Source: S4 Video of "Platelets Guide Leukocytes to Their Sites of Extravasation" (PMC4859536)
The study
The authors use multichannel in vivo fluorescence microscopy on the exposed cremaster muscle of anaesthetised mice to follow platelets, neutrophils and monocytes in inflamed microvessels, and test how these cells and their adhesion molecules affect where leukocytes leave the blood.

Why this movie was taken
It is part of the description of leukocyte behaviour at the vessel wall, without a depletion or blocking treatment mentioned. The mouse is CX3CR1-GFP/+, filmed 6 h after stimulation with the chemokine CCL2 (injected into the scrotum). Red: neutrophils (anti-Ly6G-PE antibody). Green: GFP, mainly monocytes (dim GFP for inflammatory, bright for nonclassical); GFP-positive tissue macrophages are also present in this muscle. White: probably platelets (anti-GPIbβ antibody), as in the companion movies; this caption names only red. Single panel. Grey dashed lines are drawn on the image, presumably as vessel outlines, but the paper does not explain them. Objective 20x, water immersion; no clock or scale bar; frame interval and flow direction not stated.

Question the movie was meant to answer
How do neutrophils move in and around the vessel over time, and if any cross its wall, where and in what pattern?

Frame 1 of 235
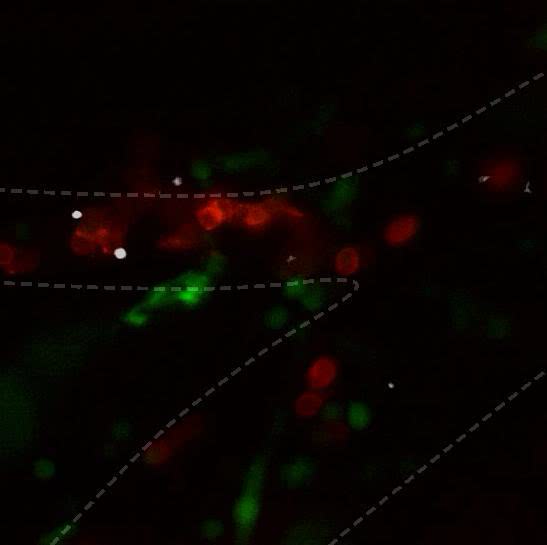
The system is a branching microvessel in mouse muscle, probably a postcapillary venule, where a narrow branch joins a wider vessel. In venules generally, inflamed endothelium displays selectins, integrin ligands and chemokines; leukocytes roll, arrest, crawl along the lining, then squeeze through the endothelium, pericytes and basement membrane. CCL2 acts mainly on CCR2-bearing inflammatory monocytes, so neutrophil recruitment at 6 h may be partly indirect. The movie asks whether neutrophils cross anywhere along the wall or share particular exit sites.

Neutrophils have already accumulated: several Ly6G-positive cells crowd together in the narrow branch, mostly near one wall just upstream or downstream of the junction, with drawn-out, overlapping outlines that suggest adhesion and crawling. Others, rounder and separate, sit at the junction and in the wider vessel. None is clearly outside the wall here, although cells projected over the lumen could lie above or below it.

GFP-positive cells are mixed among them. Round, dim ones are probably monocytes, some of them apparently already in the tissue; the bright, elongated cell spanning the branch's opposite wall could be a perivascular macrophage or a migrating monocyte. The few compact probable platelets form no thrombus. One frame cannot show movement, so arrest, crawling and crossing remain to be tested.

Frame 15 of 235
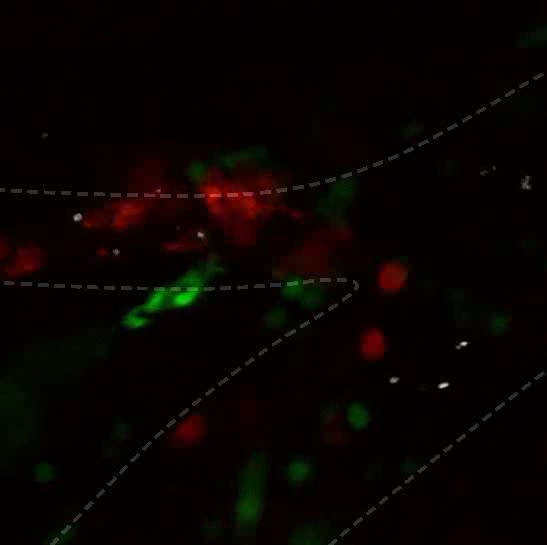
Neutrophils now fall into two populations. In the wider vessel and at its junction, rounded Ly6G-positive cells are replaced by different ones from one moment to the next, as expected of cells rolling on brief selectin bonds or carried past in the blood. In the narrow branch the cluster persists and changes shape slowly, which fits integrin-held, crawling cells.

The cluster has also shifted outward. Ly6G signal that lay just inside the wall now straddles it and reaches toward the GFP-positive cells outside. Those cells barely moved, so tissue drift is an unlikely cause. This may be the start of crossing, with several neutrophils using one short stretch of wall, but cells lying over or under the vessel could look the same.

Probable platelets touch this same stretch. A bright clump sits on the cluster midway, just before the outward shift, and is gone at the next frame; a fainter string then lies along the cluster's luminal side for a few frames. Other probable platelets stay fixed deeper in the branch and in the wider vessel, suggesting adhesion, without forming a thrombus. Contact and crossing therefore share a place, but order alone does not show that platelets cause it. The bright elongated GFP-positive cell stays in place, favouring a perivascular macrophage.

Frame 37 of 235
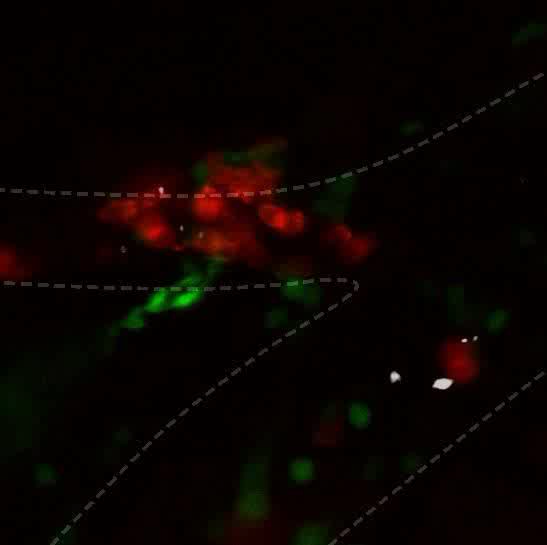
Neutrophil crossing at the hotspot now looks more convincing. The Ly6G-positive cluster that straddled the wall has moved further out, so much of its signal lies beyond the outline, packed against the GFP-positive cells there. The Ly6G-covered area outside roughly triples, mostly in the first third of the interval, then grows slowly. A quick step followed by a slow one is expected if cells pass the endothelium and then halt at the basement-membrane and pericyte layers, as seen in other cremaster work [PMC6456621], though depth is still unresolved. The elongated GFP-positive cell outside slides slightly outward and along the wall as neutrophils fill the space beneath it.

Meanwhile the lumen beside this stretch refills: rounded neutrophils appear in the branch and toward the junction, several persisting or shifting only a little. Later arrivals seem to gather where earlier ones left, probably because local chemokine, adhesion molecules or an already loosened junction favours that site. Probable platelets also return repeatedly to the luminal side of the same stretch, so they are a further candidate.

The second group stays mostly inside the wall, so its crossing is not supported. In the wider vessel, neutrophils still turn over quickly and probable platelets brighten and fade at fixed spots, without forming a thrombus.

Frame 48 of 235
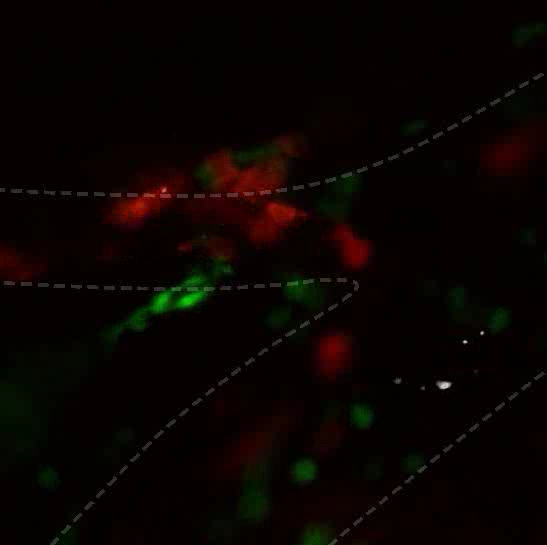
Neutrophils outside the hotspot wall now spread slowly along the vessel, while the luminal pool beside it thins. The Ly6G-positive cluster stays wedged against the GFP-positive cells, and its edge reaches a little farther along the outer wall without a clear gain in area, consistent with cells held at the pericyte or basement-membrane layers before leaving.

The bright neutrophil beneath the hotspot vanished early, without matching growth outside. It more likely let go or left the focal plane than crossed, so part of the earlier refilling was transient. Another luminal neutrophil shifted gradually wallward to join a cell that had lengthened in place, which fits integrin-dependent crawling.

Probable platelets appear in the gap that opens in this luminal pool, about one cell diameter inside the exit stretch, and reappear at the same spot after fading. A return to one spot suggests a local binding site, on the endothelium or on the adherent neutrophils.

The second group has lost a cell, and the remaining signal slants across the wall beside a probable platelet that never moved. This could be a second exit site, though depth is unresolved and one neighbouring platelet does not show guidance. New neutrophils also appear at the junction and in the wider vessel, so supply continues.

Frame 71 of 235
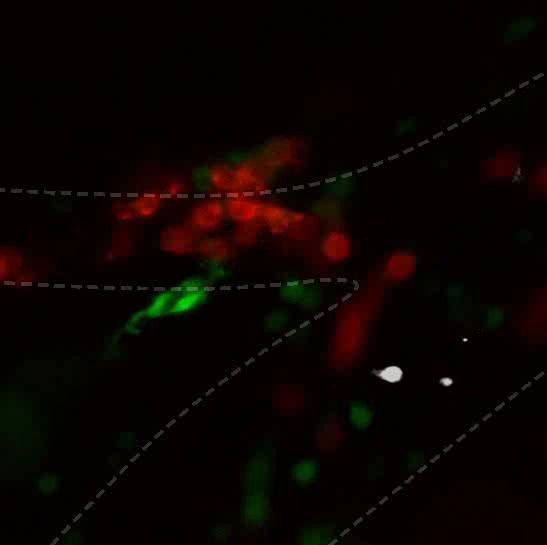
The hotspot is being resupplied from the lumen faster than it empties. Neutrophils again crowd the branch beside it, now as a chain reaching toward the junction, so the earlier thinning was temporary. The pool swells, shrinks and swells again while one rounded neutrophil holds its place, which suggests firm arrest amid neighbours that attach and let go. Local adhesion molecules or chemokine probably make this stretch sticky, and neutrophils may also capture one another.

Outside, the Ly6G-positive group stays against the GFP-positive cells and gains about a fifth in area, mostly along the vessel. Further crossing is therefore slow or limited, perhaps by the pericyte and basement-membrane layers. The second group still straddles the wall without a clear gain outside.

Probable platelets hold one spot within the luminal cluster, directly beneath the exit stretch, for most of this interval, changing size from frame to frame. That is lasting or repeated adhesion at the hotspot rather than a passing touch, though whether it draws neutrophils there cannot be told from position alone. Their signal is lost near the end, as is that of the platelet beside the second group. In the wider vessel a larger clump has just appeared where platelets had sat earlier, suggesting recapture.

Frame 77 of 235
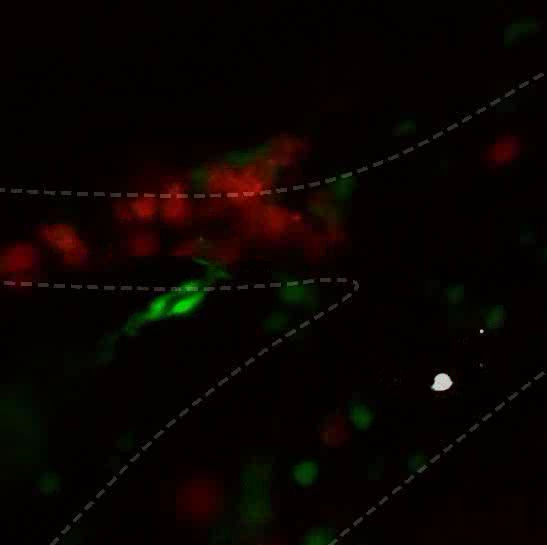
Neutrophils at the hotspot are exchanging with the blood rather than crossing in bulk. Several left the luminal pool abruptly at the start of this interval, and the outer group against the GFP-positive cells did not grow to match, so they probably detached. My statement that resupply outpaced emptying held only briefly. At the junction end, the rounded neutrophil gave way to changing, sometimes stretched signal reaching toward the wider vessel, as if shear pulls weakly held cells away. Slight defocus also softens the cluster.

Supply now comes from deeper in the branch: one rounded neutrophil lingered over several frames, shifting slightly toward the cluster before lengthening, which fits slowing and integrin engagement. Others fill the gap between the second group and the hotspot.

The platelet clump did not travel. Probable platelets blink at two fixed spots in the wider vessel, favouring adhesion or repeated capture there, away from the hotspot. Nearby round GFP-positive cells stay put while neutrophils pass, suggesting arrested monocytes or cells outside the lumen.

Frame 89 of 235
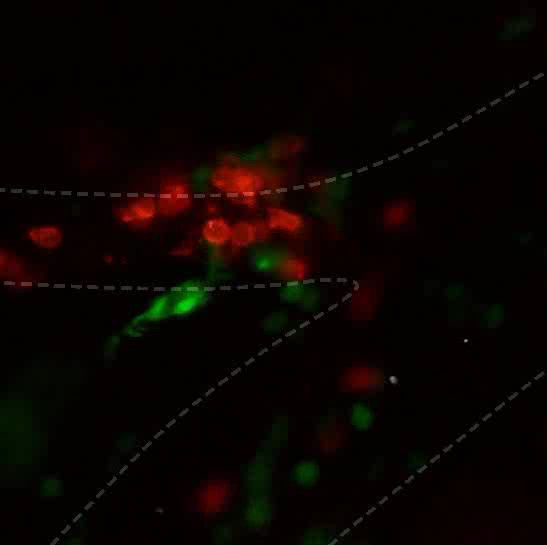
The luminal cluster is turning over while the neutrophils outside stay put, so adhesion and exchange with the blood still outpace visible crossing. The pool thins midway, then rounded Ly6G-positive cells reappear, now resolved individually, partly through sharper focus. At the junction end, a neutrophil stretches from the cluster, followed by a separate oval cell farther out that then disappears; probably shear pulls weakly bonded cells free. The outer group shows no clear gain.

Deeper in the branch, the lengthened neutrophil becomes compact, drifts slightly away from the hotspot, then holds, so I no longer read it as supply heading there.

Probable platelets briefly sit on neutrophils beside the bright GFP-positive cell, whose tip reshapes while its body stays fixed, which fits a probing macrophage. That contact fades without an exit forming there. A new GFP-positive cell, probably a monocyte, has just appeared in the branch. The large platelet clump shrinks and is lost within a few frames, but smaller signal keeps returning to its spot, so a weak, repeatedly used platelet-binding site remains the likelier reading.

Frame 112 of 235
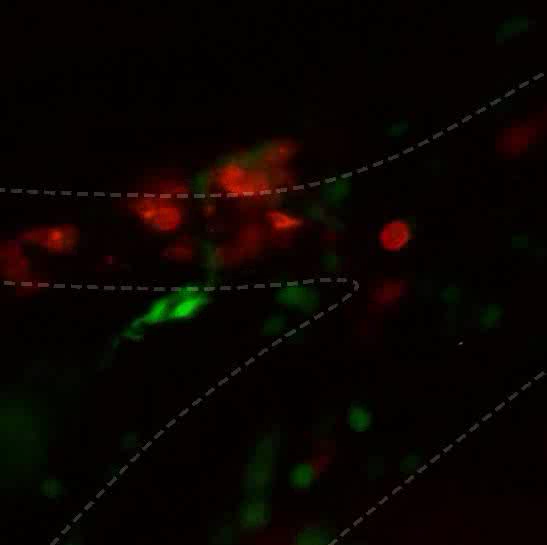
Neutrophils arrest and let go at the hotspot, while the group outside spreads a little. The luminal pool thins, then rounded Ly6G-positive cells line up toward the junction and vanish again. A large bright one appears briefly over the pool and is gone at once, too fast for crossing. One wedge-shaped neutrophil keeps its place throughout, tapering toward the junction, which suggests firm integrin-based adhesion under shear.

Outside, a dim lobe at the far end of the outer group brightens and joins the main mass late in the interval, while total Ly6G signal there rises by only about a tenth. That fits cells already outside spreading along the GFP-positive neighbours at least as well as new crossing.

The second group shows less signal at the wall and a rounded cell inside, weakening my case for an exit there. Deeper in the branch, the compact neutrophil lengthens again toward the hotspot, probably crawling.

The GFP-positive cell that had just appeared left quickly, as expected of a briefly captured monocyte. With fewer neutrophils covering it, faint GFP signal spans the branch from the bright cell's tip toward the hotspot, possibly a macrophage process wrapping the vessel. Faint probable platelets recur beside it; another large clump in the wider vessel only passes.

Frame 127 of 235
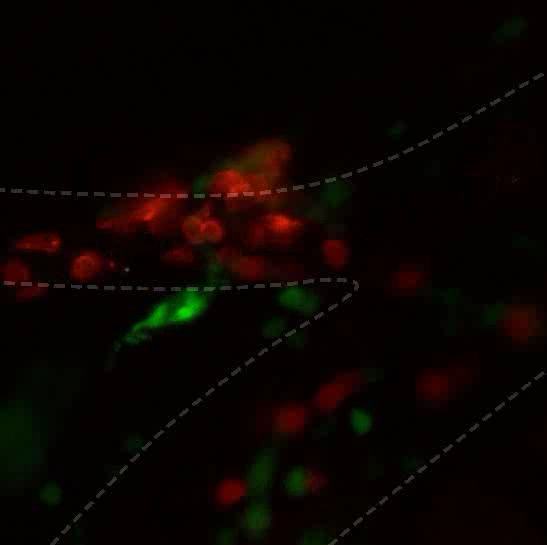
Neutrophils are refilling the luminal side of the hotspot, while the outer group holds its extent, so arrest remains easier to see than crossing. A rounded neutrophil, briefly touched by a probable platelet, appears where the faint GFP-positive process spans the branch. Rounded neutrophils then shift and replace one another there, ending as a touching pair. The process persists, favouring a real macrophage extension, but whether it helps hold them is a guess. The wedge-shaped neutrophil stays anchored.

The second group gradually lengthens along the inner wall, its tapered end pointing away from the hotspot. That fits crawling within the lumen and further weakens my case for an exit there.

In the wider vessel, a late burst of neutrophils arrives. A large platelet clump keeps one position over several sampled moments, shrinks and disappears, so at least some clumps attach briefly rather than only pass. A neutrophil then occupies that spot, possibly captured by residual platelets, possibly by chance.

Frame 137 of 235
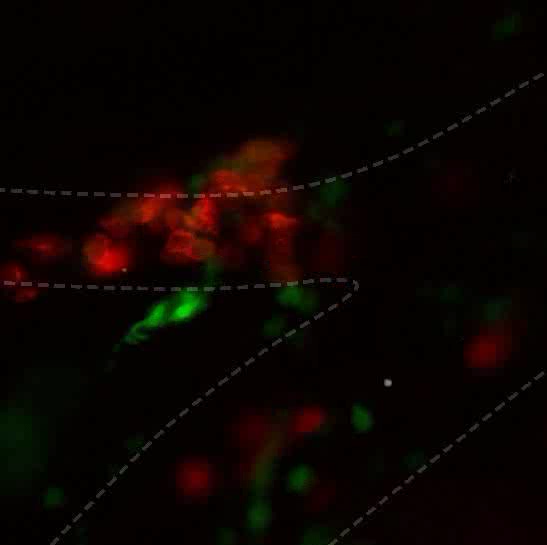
Neutrophils accumulate on the hotspot's luminal side faster than they leave it, and the pool there grows by about a third. Loss is also visible: a rounded Ly6G-positive cell lingers where the branch meets the wider vessel, edges around the fork's tip, then is gone. That stepwise path fits slow rolling or crawling on adhesive bonds before release, and suggests blood drains from the branch into the wider vessel. Another neutrophil settles on the wall opposite the hotspot and dims in place, without visible crossing.

The outer group widens by about a tenth against its GFP-positive neighbours, too little to separate slow crossing from spreading.

At the tip of the GFP-positive process, the touching pair rearranges but stays, ending as a short chain toward the hotspot. One member carries GFP signal, so it may be a monocyte among neutrophils or simply overlap the process. The wedge-shaped neutrophil holds.

Deeper in the branch, a resident neutrophil beside a fixed probable platelet twice gains a bright neighbour, one lost quickly. In the wider vessel, neutrophils nearly clear, then return; a platelet clump flares where faint signal recurs, favouring repeated capture.

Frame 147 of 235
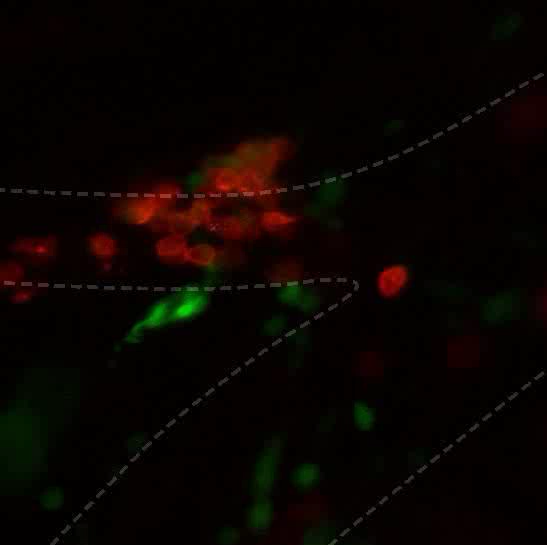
Neutrophils at the hotspot hold a stable adherent core while others are caught and released around it, and the group outside grows slightly again. The wedge-shaped cell and the pair at the GFP-positive process stay, probably integrin-held. At the junction end, rounded neutrophils appear twice and vanish almost at once, too briefly for exit, and the bright neighbour of the resident cell deeper in the branch leaves at once.

Beyond the wall, Ly6G-positive area and brightness both rise by about a tenth, and individual rims show in the outer group next to the wall. A few cells may be slipping out slowly, although none is followed through.

The pair member carrying GFP signal now has a clear Ly6G outline, so it is more likely a neutrophil overlapping the process than the monocyte I suggested.

The second group reaches toward the resident neutrophil, then pulls back near the wall, so its tapering looks more like probing than steady crawling away.

Probable platelets collect in a gap within the luminal cluster, peak and fade. In the wider vessel, scattered neutrophils keep replacing one another, some streaked by fast passage; one has just appeared off the fork's tip.

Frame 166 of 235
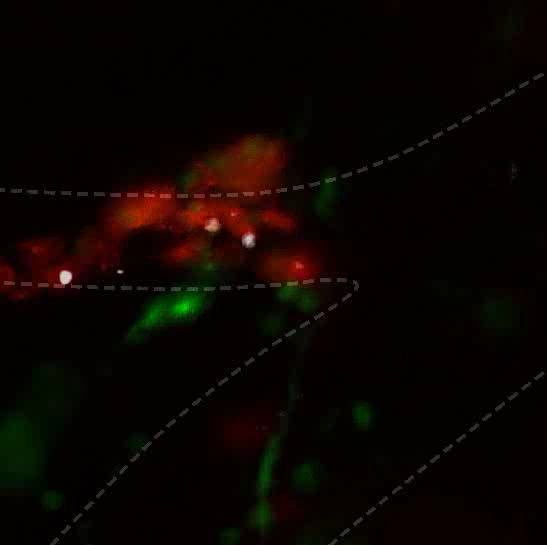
Probable platelets now sit persistently among the hotspot's luminal neutrophils. One clump touches a neutrophil at the GFP-positive process and fades. Others then appear within the cluster and in the gap beside the wedge-shaped cell; the gap stays occupied without a break to the end of the interval and the cluster site on most frames, while a brighter one near the process vanishes. Activated platelets can bind intravascular neutrophils through P-selectin–PSGL-1 [PMC5116072], but the focal plane shifted as they appeared, so some may have been present already.

The outer group meanwhile gains about a fifth in Ly6G area and total signal. Blurring cells that are already there would not raise the total, so slow crossing near this platelet site is plausible, although a new focal depth may reveal cells hidden before and no single exit is seen.

The pair at the process loses its separate outlines and dims, so I overstated the core's stability; defocus may contribute. The wedge-shaped neutrophil holds. At the junction end, Ly6G signal spans the branch, then gathers on the wall near the fork, which fits cells shifting between adhesion sites.

Neutrophil traffic in the wider vessel becomes sparse. A thin GFP-positive process there sharpens toward the fork, probably a tissue macrophage extension coming into focus rather than growing.

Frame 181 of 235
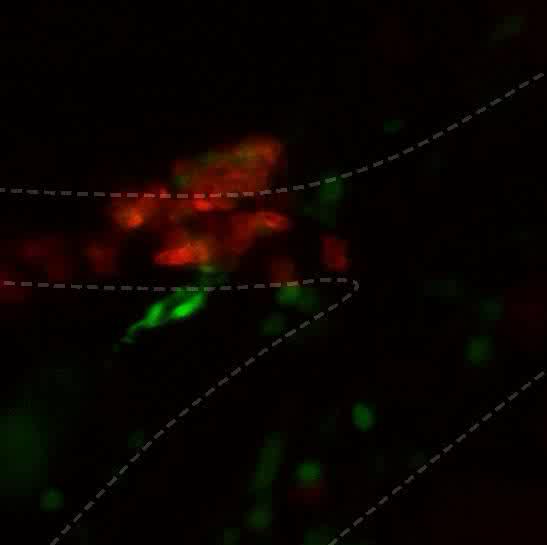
Probable platelets stay among the hotspot's luminal neutrophils for most of this interval, then drop out of view. The clump inside the cluster keeps its place from frame to frame with few gaps, the one beside the wedge-shaped cell fades and returns, and a short string of spots flares along the cluster. All dim together as the focal plane shifts and the bright GFP-positive cell sharpens, so loss of focus explains this at least as well as release. A larger clump at the fork's wall is only brief. The outer group keeps its extent, so no crossing is seen to follow the contact.

The neutrophils stay arrested. The wedge-shaped cell, now with a Ly6G rim as expected of a surface label, still tapers toward the junction. A neighbour at the GFP-positive process looks longer and brighter. Near the fork, rounded cells come and go until an oval one lingers. A flattened strip lies under the hotspot wall, possibly a cell spreading before crossing.

The same focus change means that dimming deeper in the branch is not clear loss. It also resolves the bright GFP-positive cell into two elongated lobes with a thin tail: one branched macrophage or two adjoining cells.

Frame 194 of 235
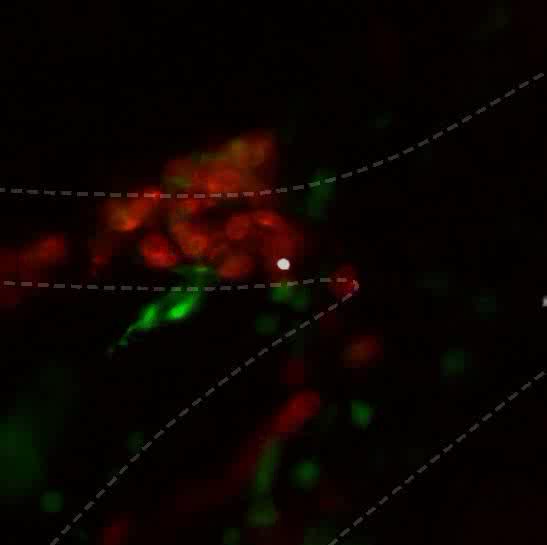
Neutrophils are packing the hotspot's luminal side again, and the balance has swung back from release to capture. Beside the GFP-positive process, the neighbour I called longer resolves into two cells: a rimmed, rounded neutrophil that stays and a tapered one that rounds up. Another rounded cell settles toward the junction and also persists, suggesting firm arrest, although sharper focus helps separate them. The wedge-shaped neutrophil remains, now crowded by neighbours.

At the junction end, Ly6G signal briefly arcs from the cluster to the fork, then breaks, leaving a rounded cell that edges onto the fork's tip. This repeats the earlier departure route and supports drainage into the wider vessel. There, neutrophils return in bursts, one drawn into a streak along the vessel, probably by fast movement.

The outer group shows individual rounded cells and gains about a tenth in area, more in brightness, so slow crossing may continue, although the flattened strip was not followed out. The GFP-positive process broadens slightly at its luminal-side tip, perhaps probing. Probable platelets appear at changing spots around the cluster, favouring brief contact.

In the wider vessel a round GFP-positive cell has set off, moving steadily by about one cell diameter, probably a monocyte crawling on the wall.

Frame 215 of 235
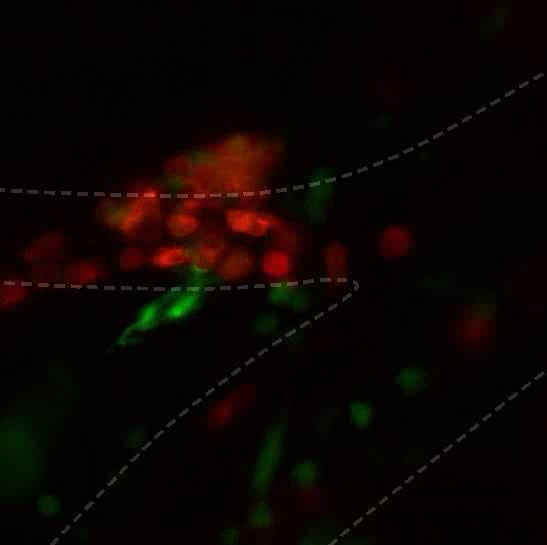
Neutrophils at the hotspot keep an adherent core that rearranges slowly while neighbours come and go quickly, and Ly6G signal outside the wall keeps rising. The outer group gains a little over a tenth in area and nearly a fifth in total signal, along the same stretch, which fits slow continued crossing, although shifting tissue contributes and no cell is followed through.

The rimmed, rounded neutrophil beside the GFP-positive process moves toward the process and its wall, flattens early, then creeps slightly closer to the tip. That gradual change fits integrin-based spreading and crawling, though whether the process guides it is a guess. The rounded cell on the process's other side holds, supporting firm arrest, and the wedge-shaped neutrophil still tapers toward the junction.

At the junction end, an oval neutrophil shifts toward the fork and then holds there, dimming. Traffic in the wider vessel nearly clears before returning, while the GFP-positive cell there creeps on by about two cell diameters at a steady pace. Late in the interval, neutrophils line up deeper in the branch and a bright rounded one appears against the wall opposite the outer group; capture is likely, but its persistence is untested.

The large probable platelet clump vanished at once, and tiny spots beneath the wedge-shaped cell lasted only briefly.

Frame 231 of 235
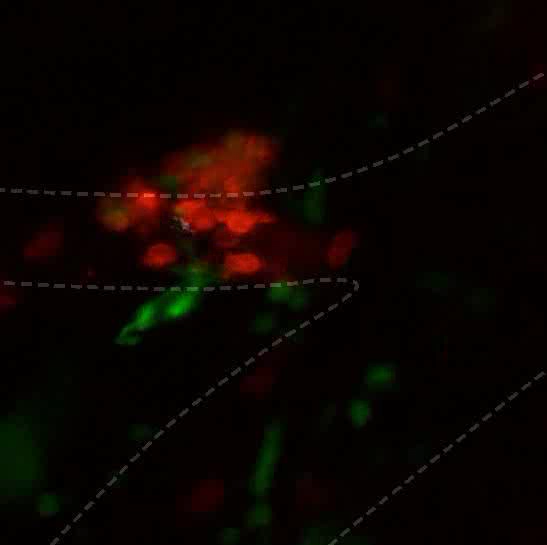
Neutrophils still exchange with the blood faster than they visibly cross. The bright one against the wall opposite the outer group vanished at once, so that was not lasting capture. A different rounded neutrophil then arrives at the GFP-positive process, stays, slides slowly along the wall toward the junction and lengthens, which fits arrest followed by crawling with the suspected flow. Its neighbour over the process later disappears abruptly, exposing faint GFP signal toward the hotspot and more likely released than crossed, since the outer group barely gains. The wedge-shaped cell and the oval one near the fork hold.

Probable platelets touch the new neutrophil briefly; a clump has just appeared beside the hotspot's wallward cells, its persistence untested.

In the wider vessel, the round GFP-positive cell keeps creeping by a little more than one cell diameter, until it lies alongside a fixed neighbour and slows. Steady, slow movement along the vessel fits a crawling monocyte, as patrolling monocytes do in other vessels [PMC8485030], while the neighbour could be arrested or outside the lumen. A third has gone. Neutrophil traffic nearly clears, then returns sparsely, and the row deeper in the branch was transient.

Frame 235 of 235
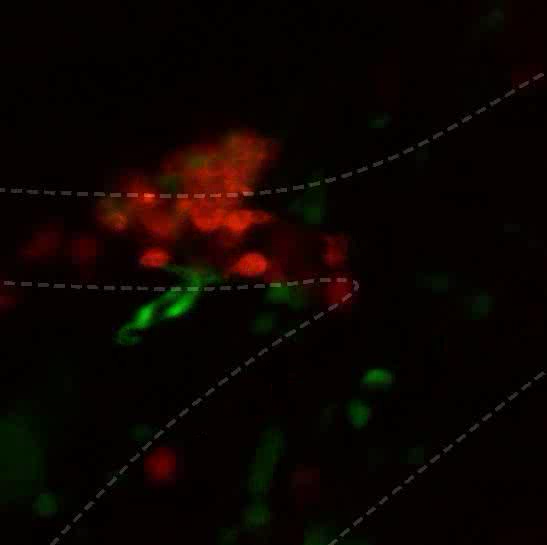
Neutrophils end the movie as they have spent most of it: an adherent core on one short stretch of wall, with other cells caught and released around it. Two rounded, rimmed cells appear beside the GFP-positive process; one soon vanishes and the other blurs into the cluster, too fast to show crossing. The neutrophil across the process still creeps toward the junction, a narrow tail trailing, which fits integrin-based crawling. Another Ly6G-positive cell reaches the fork's tip, repeating the likely drainage route.

The platelet clump by the wallward cells disappeared at once. Another compact one touched the crawling neutrophil, shrank to a speck and was lost.

The GFP-positive process now shows two arms along the inner wall, probably a macrophage extension revealed by slightly different focus.

The outer group does not change in these few frames, but its Ly6G-positive area is now more than twice that at frame 71 and nearly three times that at frame 37. The movie therefore best supports a fast early outward shift at one hotspot, then slow further gain at the same place beside a luminal pool that also grew. Probable platelets returned repeatedly to that site, so guidance is possible, but unresolved depth and the lack of a blocking test leave it unproven.

